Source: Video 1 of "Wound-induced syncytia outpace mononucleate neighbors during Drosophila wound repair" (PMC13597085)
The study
The authors make laser wounds in the notum (dorsal thorax epithelium) of living Drosophila pupae and use live imaging to follow how the surrounding epithelial cells behave during repair. Before wounding, this tissue is a single layer of diploid cells, each with one nucleus, that still divide.

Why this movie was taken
It is the first, descriptive recording of a wound in otherwise normal tissue, with no gene knocked down. Red is p120ctn-RFP, an adherens junction protein that outlines the epithelial cell borders; green is Histone-GFP (His2Av), which marks nuclei. It is a single panel. The first frame is labelled "Pre-wound"; the wound is made with one pulse of a 355 nm laser, and the printed clock then runs to 8 h. The usual schedule in the paper is every 2 min for the first 30 min, then every 10 min. The white box on the first frame only marks the area used in a figure. In flat projections a nucleus may lie outside its own cell's apical outline. Scale bar 20 µm.

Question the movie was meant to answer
How do the cell borders and nuclei around a laser wound change over the hours after wounding?

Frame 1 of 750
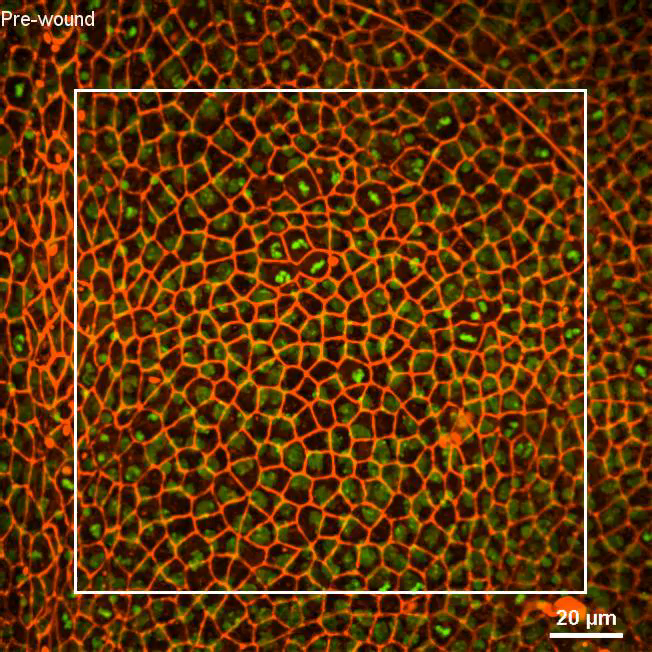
The pupal notum is still an intact, proliferating epithelial sheet. Its cells are joined near their apical surfaces by adherens junctions, where p120-catenin binds the cadherin tails and helps keep cadherin at the membrane. These junctions transmit actomyosin tension between neighbours, so the sheet can remodel and divide without opening a gap. Here p120ctn traces an unbroken network of polygonal cells, mostly about 6–10 µm across; cells along one flank are elongated and aligned, probably reflecting local tissue tension or patterning.

Histone-GFP shows mostly small, dim nuclei of similar size, as expected for diploid interphase cells. Scattered cells have compact, bright chromatin because they are in mitosis: some are rounded and enlarged with a metaphase plate, while one pinched, dumbbell-shaped cell near the centre holds two separated chromatin masses, so it is undergoing cytokinesis within the sheet. Division is therefore the baseline against which later nuclear changes must be judged.

The laser pulse will destroy cells and break this tension-bearing network. In other epithelia, survivors close such gaps by crawling, contracting an actomyosin cable, rearranging, enlarging through endoreplication, or fusing. Following borders and nuclei together can help distinguish these: lost borders with pooled nuclei would suggest fusion, whereas enlarged single nuclei would suggest endoreplication.

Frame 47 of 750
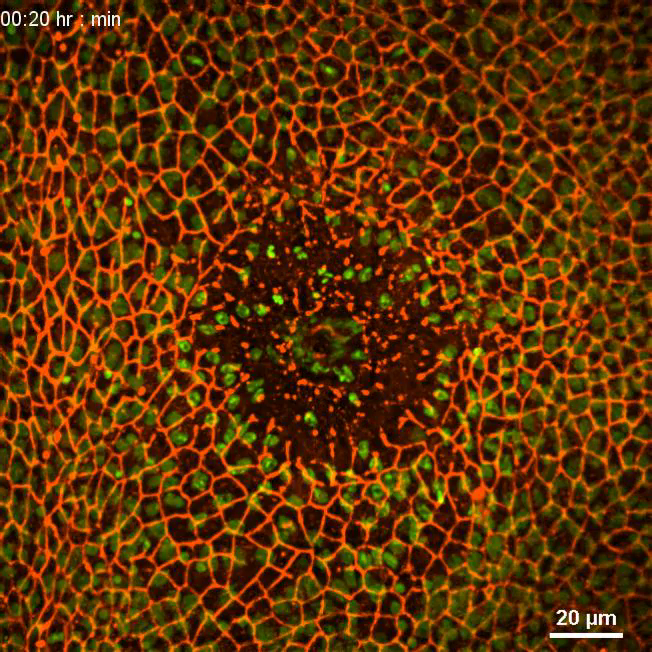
The laser pulse has killed or badly damaged the central cells, and the injury then spreads through cells that initially kept their outlines. At time zero, nuclear structure is already smeared within a disc about 20 µm across, while most borders beyond it persist, though many are broken near the disc. Over the next 10 minutes, p120ctn breaks into short bars and puncta across a zone about 65–75 µm wide; expansion then slows by 20 minutes.

This delay suggests active junction disassembly or delayed lysis as well as direct tearing. In other work on laser-wounded notum, cavitation permeabilises cells around the ablation, letting calcium in; calcium-activated proteases could be cutting junction proteins here. Early fusion could also remove borders between survivors, but missing p120ctn alone cannot distinguish it from death.

Many nuclei remain in the borderless zone. Its condensed mitotic chromatin barely changes, suggesting stalled or dead cells, while fewer mitoses are visible in the surrounding sheet. The wound has not begun to close.

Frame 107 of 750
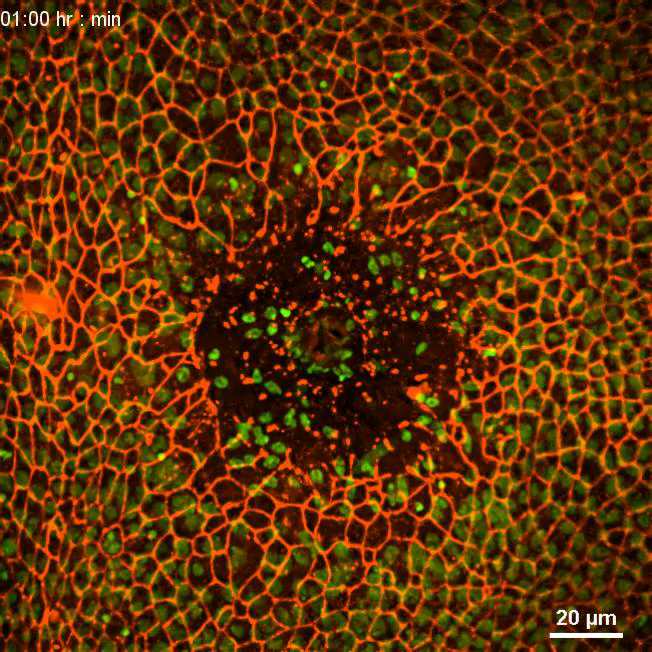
The surviving epithelium is reorganising its margin for repair, though the gap hasn't clearly narrowed. On one side, p120ctn borders lengthen into radial strands that point into the wound. Many have free inner ends, perhaps because the leading surfaces have no neighbour to form junctions with. This fits cells spreading or being pulled forward.

Between these strands, broken borders give way to broad compartments containing puncta and several nuclei. Borders are therefore probably being lost between living cells, consistent with fusion, although nuclei displaced beneath the apical plane could also explain this. It also refines the last note: part of the outer fragmented zone was probably living tissue.

Inside, compact nuclei and p120ctn fragments persist and drift centrally as a loose mat of dead-cell remains, leaving dark strips behind them. From about 50 minutes, a bright body moves from the margin into the wound, and another enters from the flank. They may be hemocytes carrying engulfed debris, but neither marker identifies them.

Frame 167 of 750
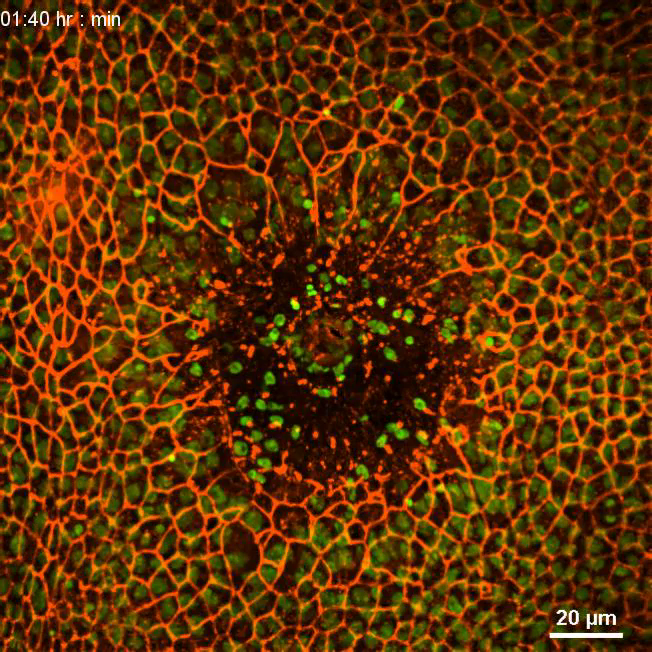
The surviving epithelium has begun to advance into the wound while dissolving some of its internal borders. Fine p120ctn puncta spread inward over the formerly empty strips at both flanks. The radial strands lengthen and converge, as expected if thin cell fronts crawl forward or are pulled in by actomyosin, though neither marker shows the true front.

Fewer, more widely spaced strands now separate broad compartments, some with several nuclei. Together with fragmenting borders at the opposite margin, this strengthens the case for fusion into syncytia, which could pool cytoplasm and let one large cell extend without rearranging many junctions. Cell mixing or membrane continuity hasn't been shown, however, and some small cells could have been extruded.

The central scar and most compact nuclei persist, so clearance is slow. The bright body changes position and shape, then disappears from view, and similar bodies appear briefly near the margin; this fits roaming hemocytes, still unproven.

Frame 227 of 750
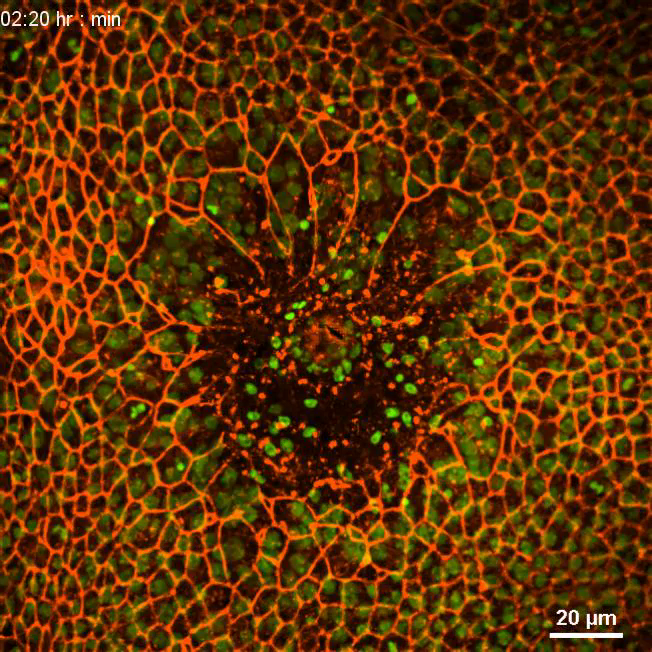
The epithelium is now advancing as a few large, multinucleate units, which makes fusion the best explanation so far. In the biggest compartment, beside the wound's flank, about a dozen dim, rounded nuclei share a single continuous p120ctn outline. The puncta between them thin out over these 40 minutes, as if the remains of dissolved junctions are being cleared. Most of these nuclei are about as large as those in distant cells, so endoreplication doesn't explain compartments of this size. Overlapping cells in the projection remain possible without a cytoplasmic mixing test.

Radial borders between these units lengthen inward, some by roughly 10 µm, and the intact nuclei follow, so cell bodies are moving in too. Pooled cytoplasm and actin could be helping the fronts spread. Compact dead nuclei and junction debris are crowded into a smaller area, probably swept ahead or overgrown, with some clearance.

Far from the margin, a few bright, paired chromatin masses suggest that division is resuming there.

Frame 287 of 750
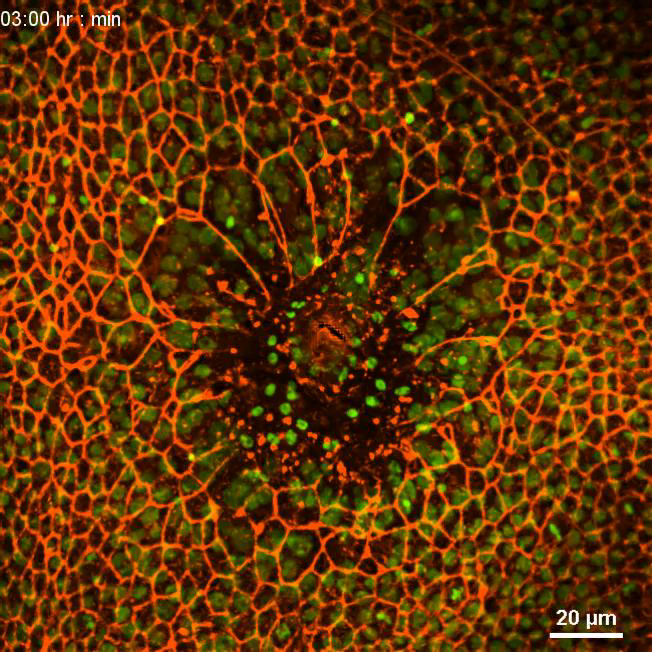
The epithelium keeps closing the wound by extending its large, probably syncytial units, while more borders dissolve within and behind the front. Beside the flank, the largest compartment keeps its group of rounded nuclei, and one of its radial borders lengthens inward by several micrometres. On the opposite side, two borders grow into long arcs that flank another broad, multinucleate unit.

Between the closely spaced radial strands, one border frays into bright clumps at its outer end, while its inner end bends to meet a neighbouring strand. This could be one cell merging with the cells behind it as its neighbours make contact ahead, so units with more pooled cytoplasm may be outpacing smaller cells. Narrow, lens-shaped outlines beside the largest compartment also shrink; they may be small cells being absorbed or extruded.

The ring of dead nuclei and debris tightens only slightly. Farther out, a few bright, bar-like chromatin masses support the return of mitosis away from the wound.

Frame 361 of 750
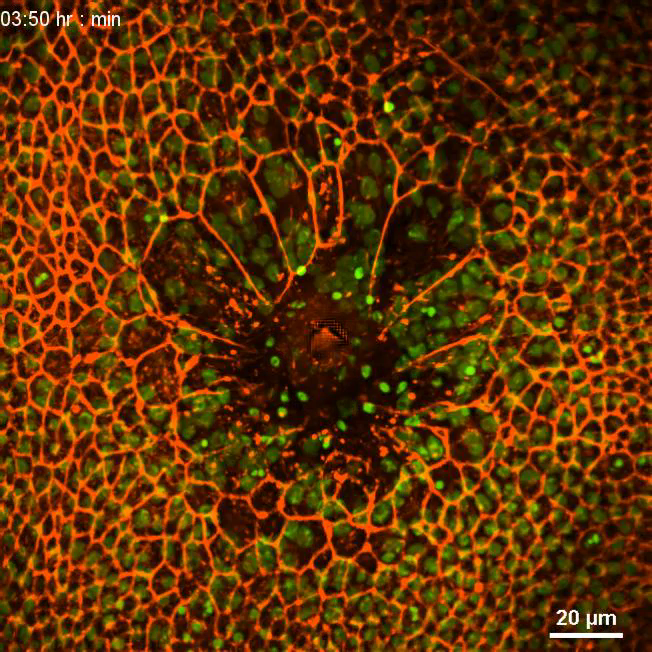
The large, probably syncytial units are winning the leading edge, and a smaller cell has been cut off from it. Between the radial strands, that narrow cell is now a closed p120ctn outline, while the unit beside it spreads underneath and carries dim, intact nuclei close to the scar. The last note's merger with cells behind isn't established: the outline has closed at both ends, although the puncta inside may precede fusion or shrinkage.

On the opposite flank, two curved borders straighten and reach inward by roughly 5–13 µm, consistent with tension as the units spread. Fusion probably continues behind the front: beside the flank, a border remnant breaks up between 3:40 and 3:50, and an enlarged cell farther back fills with puncta.

Compact dead nuclei and debris thin out, especially on the side where the front nears the scar. They may be overgrown, engulfed or degraded; the markers cannot tell. Paired mitotic chromatin still appears only in distant cells.

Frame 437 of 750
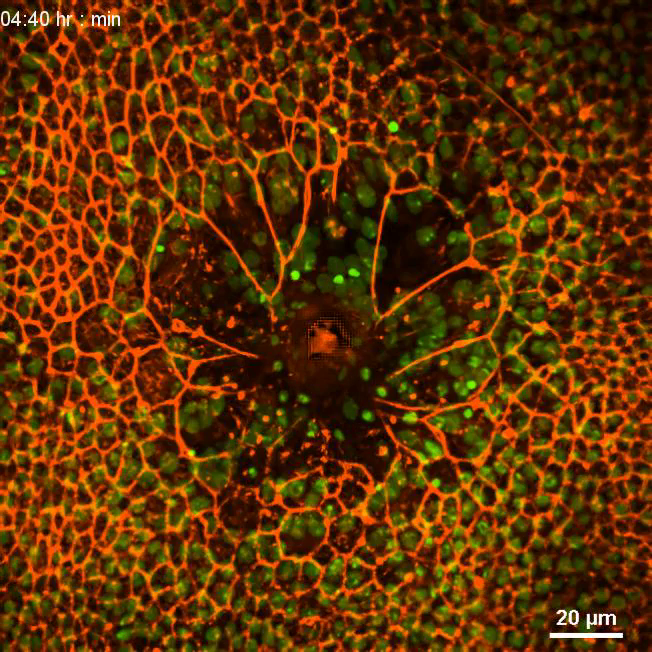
The large units, probably syncytia, now appear to be absorbing the smaller cells left between them. The narrow cell cut off earlier keeps a closed outline at first, then opens: its inner end breaks up, and by 4:40 its border facing the nucleus-rich unit is a short stub above a clump of p120ctn, while its other border has joined the neighbouring radial strand. Opening along one side fits fusion with that unit better than the shrinkage I left possible, although some extrusion can't be excluded without a cytoplasmic label.

The largest compartment empties of visible nuclei: the half-dozen or so still seen there at 3:50 are almost gone by 4:20, while p120ctn puncta fill it. They have probably moved deeper or along the unit, since death would leave bright, compact chromatin.

On the opposite flank, clustered nuclei come to share a smoother, arced outline as short borders between them disappear. Two strands join in a V beside the scar, and across the wound two long borders meet there, so neighbouring units are making contact and forming new junctions. Compact dead nuclei fall from about 21 to 14, persisting mostly on the lagging side. Because p120ctn doesn't mark the leading edge, the remaining gap may be smaller than it looks.

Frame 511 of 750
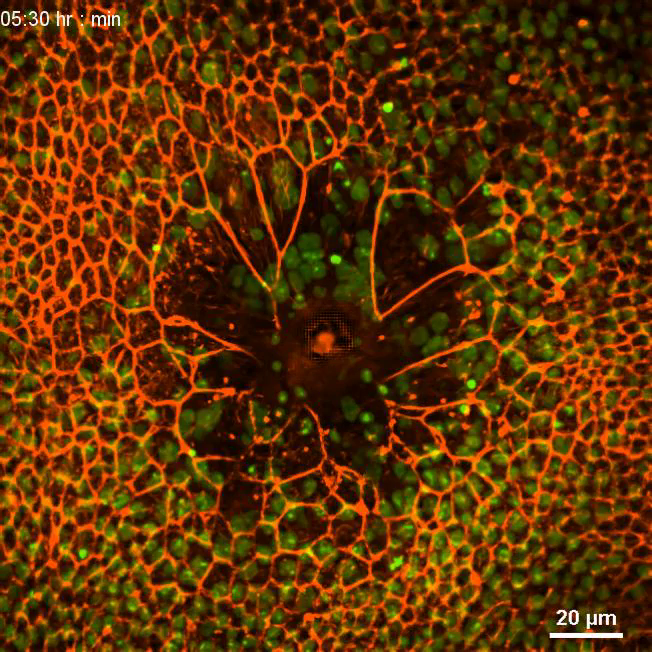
One probable syncytium is now concentrating its nuclei beside the scar, and the last note's fusion looks complete. The narrow cell's leftover border stub and p120ctn clump disappear, and nothing separates its former territory from the nucleus-rich unit. Within that unit, a dozen or so dim, rounded nuclei pack together. Cytoplasmic flow or cytoskeletal pulling could be carrying them, though neither is labelled. Some lie past the neighbouring radial strand, so nuclei may pass below the junctions, or a second unit may contribute.

Other units don't pack their nuclei in the same way. The largest compartment stays nearly empty of visible nuclei, and a crowded unit across the wound drops from about eleven to seven; these nuclei have probably moved out of the imaged depth.

On the lagging side, scattered puncta give way from about 5:10 to continuous radial borders that lengthen toward the scar, fitting new contacts between advancing cells. A large, dim nucleus among the compact dead ones suggests that living cells already lie there. Elsewhere the long borders barely move, so either advance has slowed or the units have nearly met.

Compact dead nuclei near the scar fall from about 14 to 8, suggesting clearance. Streaky p120ctn inside enlarged cells suggests junction material is still being processed.

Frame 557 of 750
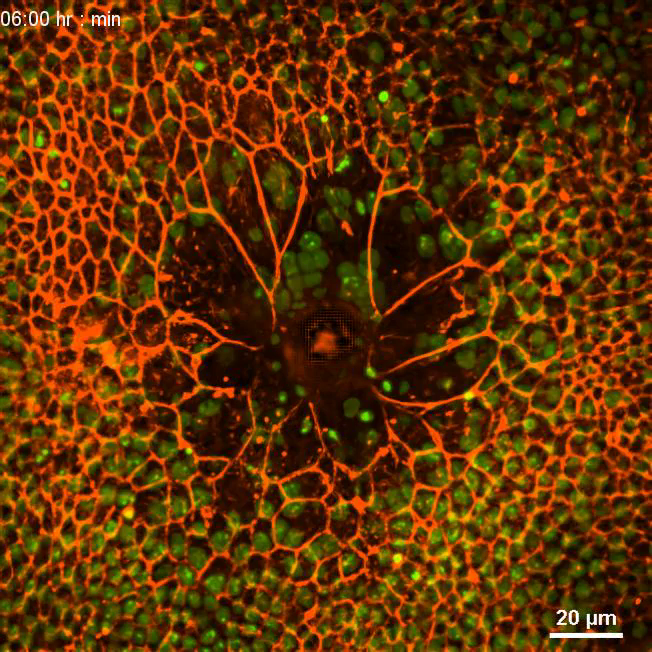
The lagging side is building continuous borders, while those elsewhere hold almost still. There, p120ctn fragments join up: a loose pair of strands becomes one smooth arc reaching about 5 µm closer to the scar, and scattered pieces nearby become a long curved border. The large, rounded, intact-looking nucleus seen earlier stays among the compact dead ones, as expected if living cells have spread beneath or through the debris and are building junctions under tension. Still borders need not mean a stalled front: other notum laser wounds close within 3–6 hours (PMC10943363), and p120ctn can't show whether a gap remains.

Fusion probably continues behind the front. The outer border of the nucleus-rich unit breaks into short stubs, which could let it merge with cells farther out. Streaky p120ctn fades in some enlarged cells, consistent with clearance of junction material.

The largest compartment still shows few nuclei, and the unit across the wound has lost more from view, so packing beside the scar is peculiar to one unit. A rounded compartment beside that unit keeps several along its outer border. The p120ctn haze that brightens and partly fades in distant cells is probably a shift in focus or tissue height.

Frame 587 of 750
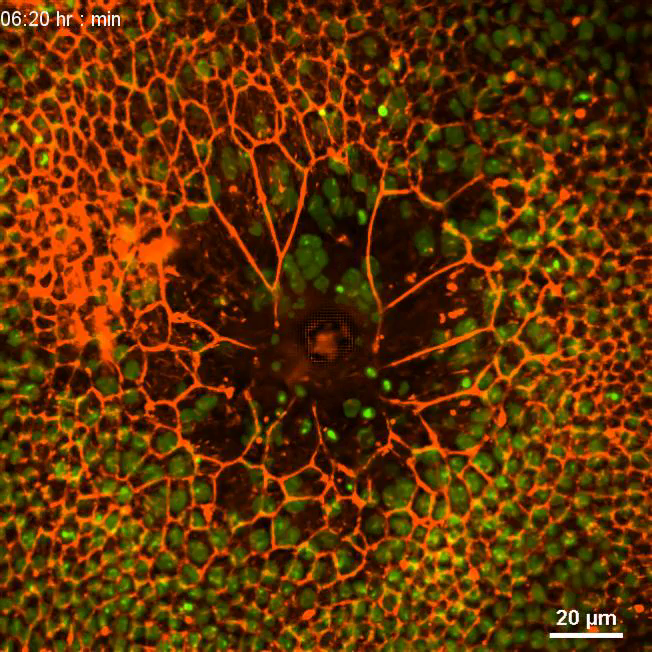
The epithelium keeps remodelling borders behind a nearly stationary front. In the rounded compartment across the wound from the largest one, the outer border stays continuous until 6:10. By 6:20 it has opened, leaving a thickened free end facing an enlarged cell with its own nuclei. An opening this fast could be the start of fusion with the cell behind, but one frame can't separate that from a local change in junction depth or a border being remade. In the next unit, a bent border remnant breaks into clumps, as expected if p120ctn is being stripped from a dissolved junction and cleared.

The stubs along the outer edge of the nucleus-rich unit have become one continuous arc in almost the same place. That border was therefore remodelled or rejoined, and my suggested merger across it is unsupported.

A short border now runs along the scar between neighbouring radial tips, perhaps a new contact between units. The packed nuclei and the lagging side barely move.

The smeared p120ctn spreading over flank cells is probably changing tissue height, since outlines persist within it.

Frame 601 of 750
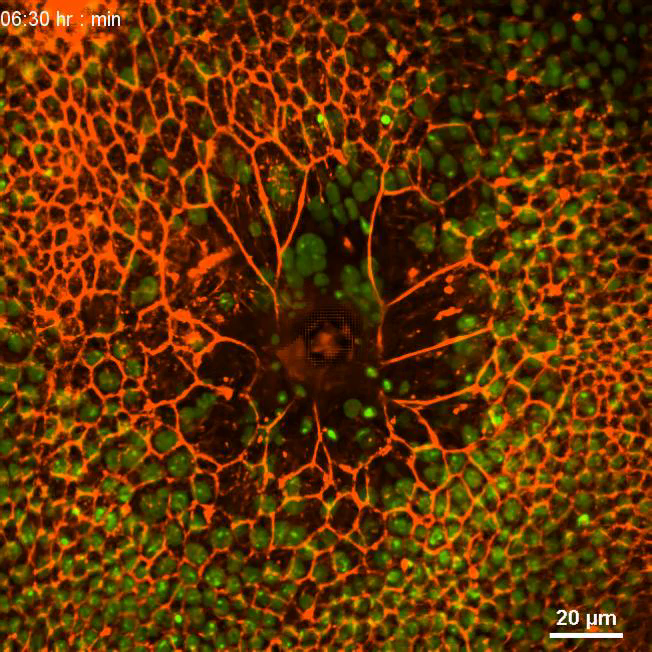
The probable syncytia are making new contacts at an almost stationary front. On the flank that had been partly obscured, a border that ended freely beside the scar at 6:20 now curves round toward its neighbour. It nearly encloses one broad unit, as expected if adjoining units meet ahead of it and assemble a thin junction. That could cut the unit off from the margin, as happened to the narrow cell earlier, although a junction rising into the imaged depth would look similar.

In the largest compartment, beside it, a thick p120ctn streak and spiky puncta surround a dim nucleus. They may be remnants of dissolved junctions being gathered for clearance, or material lying above the cells.

The haze has lifted from that flank, leaving an intact network, so it didn't mark junction breakdown. Across the wound, the gap in the rounded compartment's outer border is still open, but two time points can't show that the cells have merged. The packed nuclei and dead-cell remains at the lagging side barely change.

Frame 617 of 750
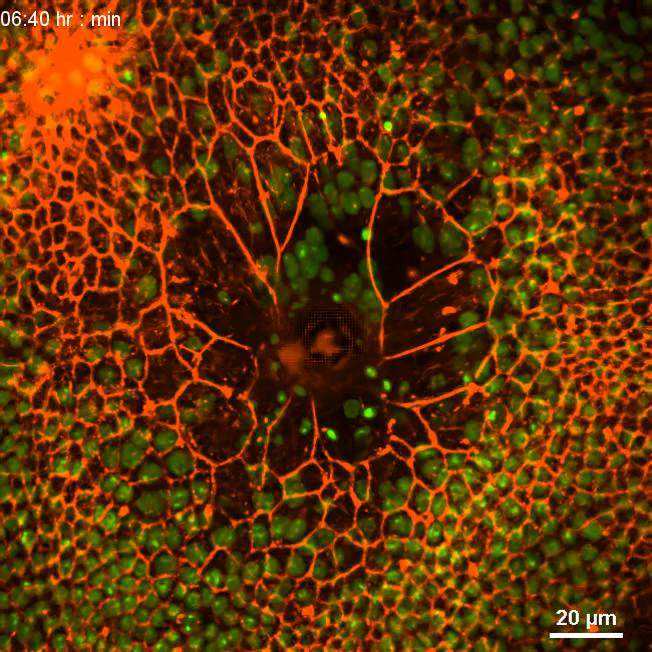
The large, probably syncytial units hold their positions near the scar while p120ctn is rearranged within and behind them. In the largest compartment, a broad unit beside the lifted haze, the thick streak and most spiky puncta vanish within 10 minutes, leaving fine streaks that run toward the wound; similar streaks persist in a unit across the scar. They may be junction remnants lying along cytoskeletal fibres. A loss this abrupt could mean clearance, but also a change in depth or a body above the sheet moving away.

The gap in the rounded compartment's outer border is now bridged by a continuous p120ctn line, so the junction was remade, or had only left the imaged depth. Borders here can open and return within 20 minutes, and a single gap is weak evidence for fusion.

The border curving round beside the scar fades at its bend, so that unit's enclosure remains unproven. The packed nuclei shift slightly, and a few compact dead nuclei persist at the lagging side, where borders have hardly moved.

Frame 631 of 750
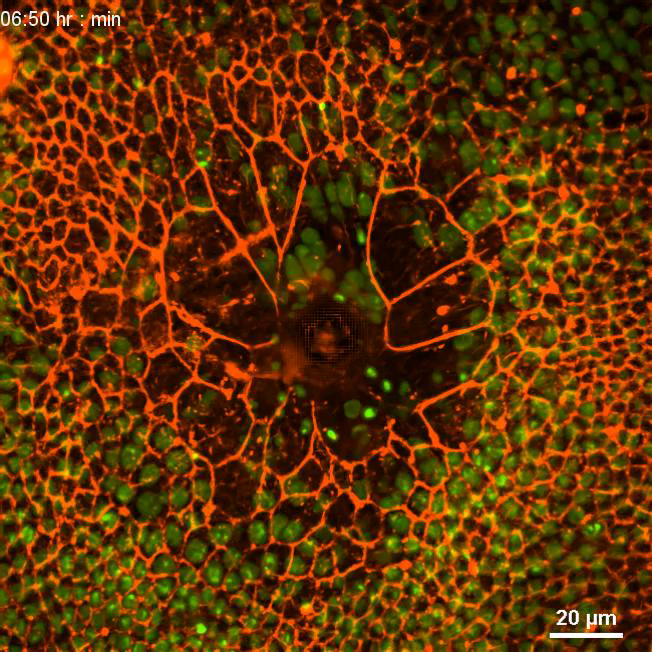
The front units, probably syncytia, are still reshaping their contacts at the margin. On the flank across from the thick-streaked unit, two borders that met at a corner now form one smooth U about 2–3 µm back from the scar, as if the junction had relaxed under tension. The next radial border loses its inner 8 µm or so, leaving a sharp bend. Its neighbours could be merging at the front, or the tip may have left the imaged depth. On the opposite flank, a border reaches several micrometres further toward the scar.

A thick, blurred p120ctn bar appears across one long radial border and spans two units. That border continues through it, so the bar is more likely a body or debris at another depth than a new junction.

The smeared bright signal has moved off the sheet, exposing intact cells, so a mobile body outside the epithelial plane now explains it better than changing tissue height.

Some packed nuclei look more elongated toward the scar, perhaps stretched by flow. Compact dead nuclei persist on the lagging side.

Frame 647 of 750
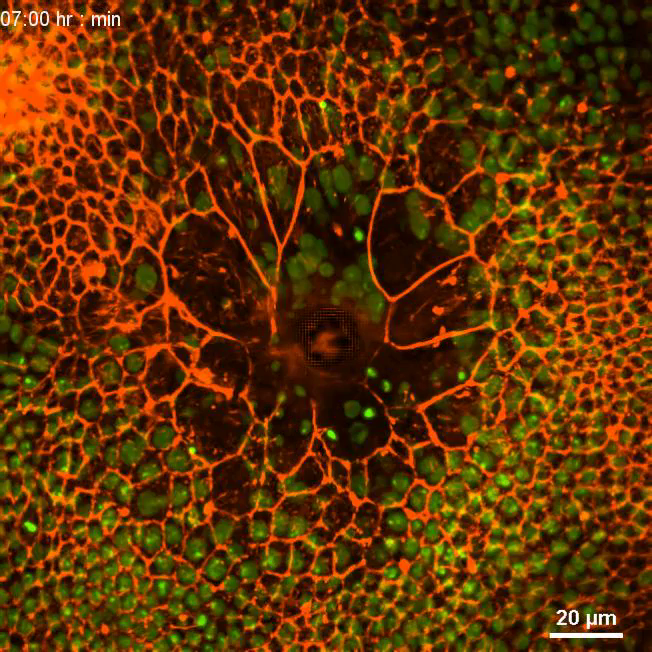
The large front units, probably syncytia, keep remodelling their contacts beside the scar. On the flank where the thick bar lay, two converging radial borders again end in one stem, which runs roughly 8 µm further along the scar than at 6:50. A similar stem was present at 6:20, so the junction has been rebuilt or has returned to the imaged depth, and the unit between the borders remains closed off from the scar. On the lagging side, a thin p120ctn border now reaches toward the scar among the dead nuclei, fitting a new junction between living cells. Not every contact holds: the border that curved beside the scar loses its inner end.

Behind the front, one cell shows coarse p120ctn streaks where its outline was clear, perhaps early junction breakdown. Its neighbour contains a nucleus nearly twice the diameter of distant ones. Endoreplication may therefore accompany fusion: in other notum wounds, nuclei within 100 µm average about 8C by 3 hours (PMC10943363). Flattening or two overlapping nuclei could mimic this.

The bar's disappearance supports a mobile body or debris. Smeared signal returns at the tissue edge, again over surviving outlines.

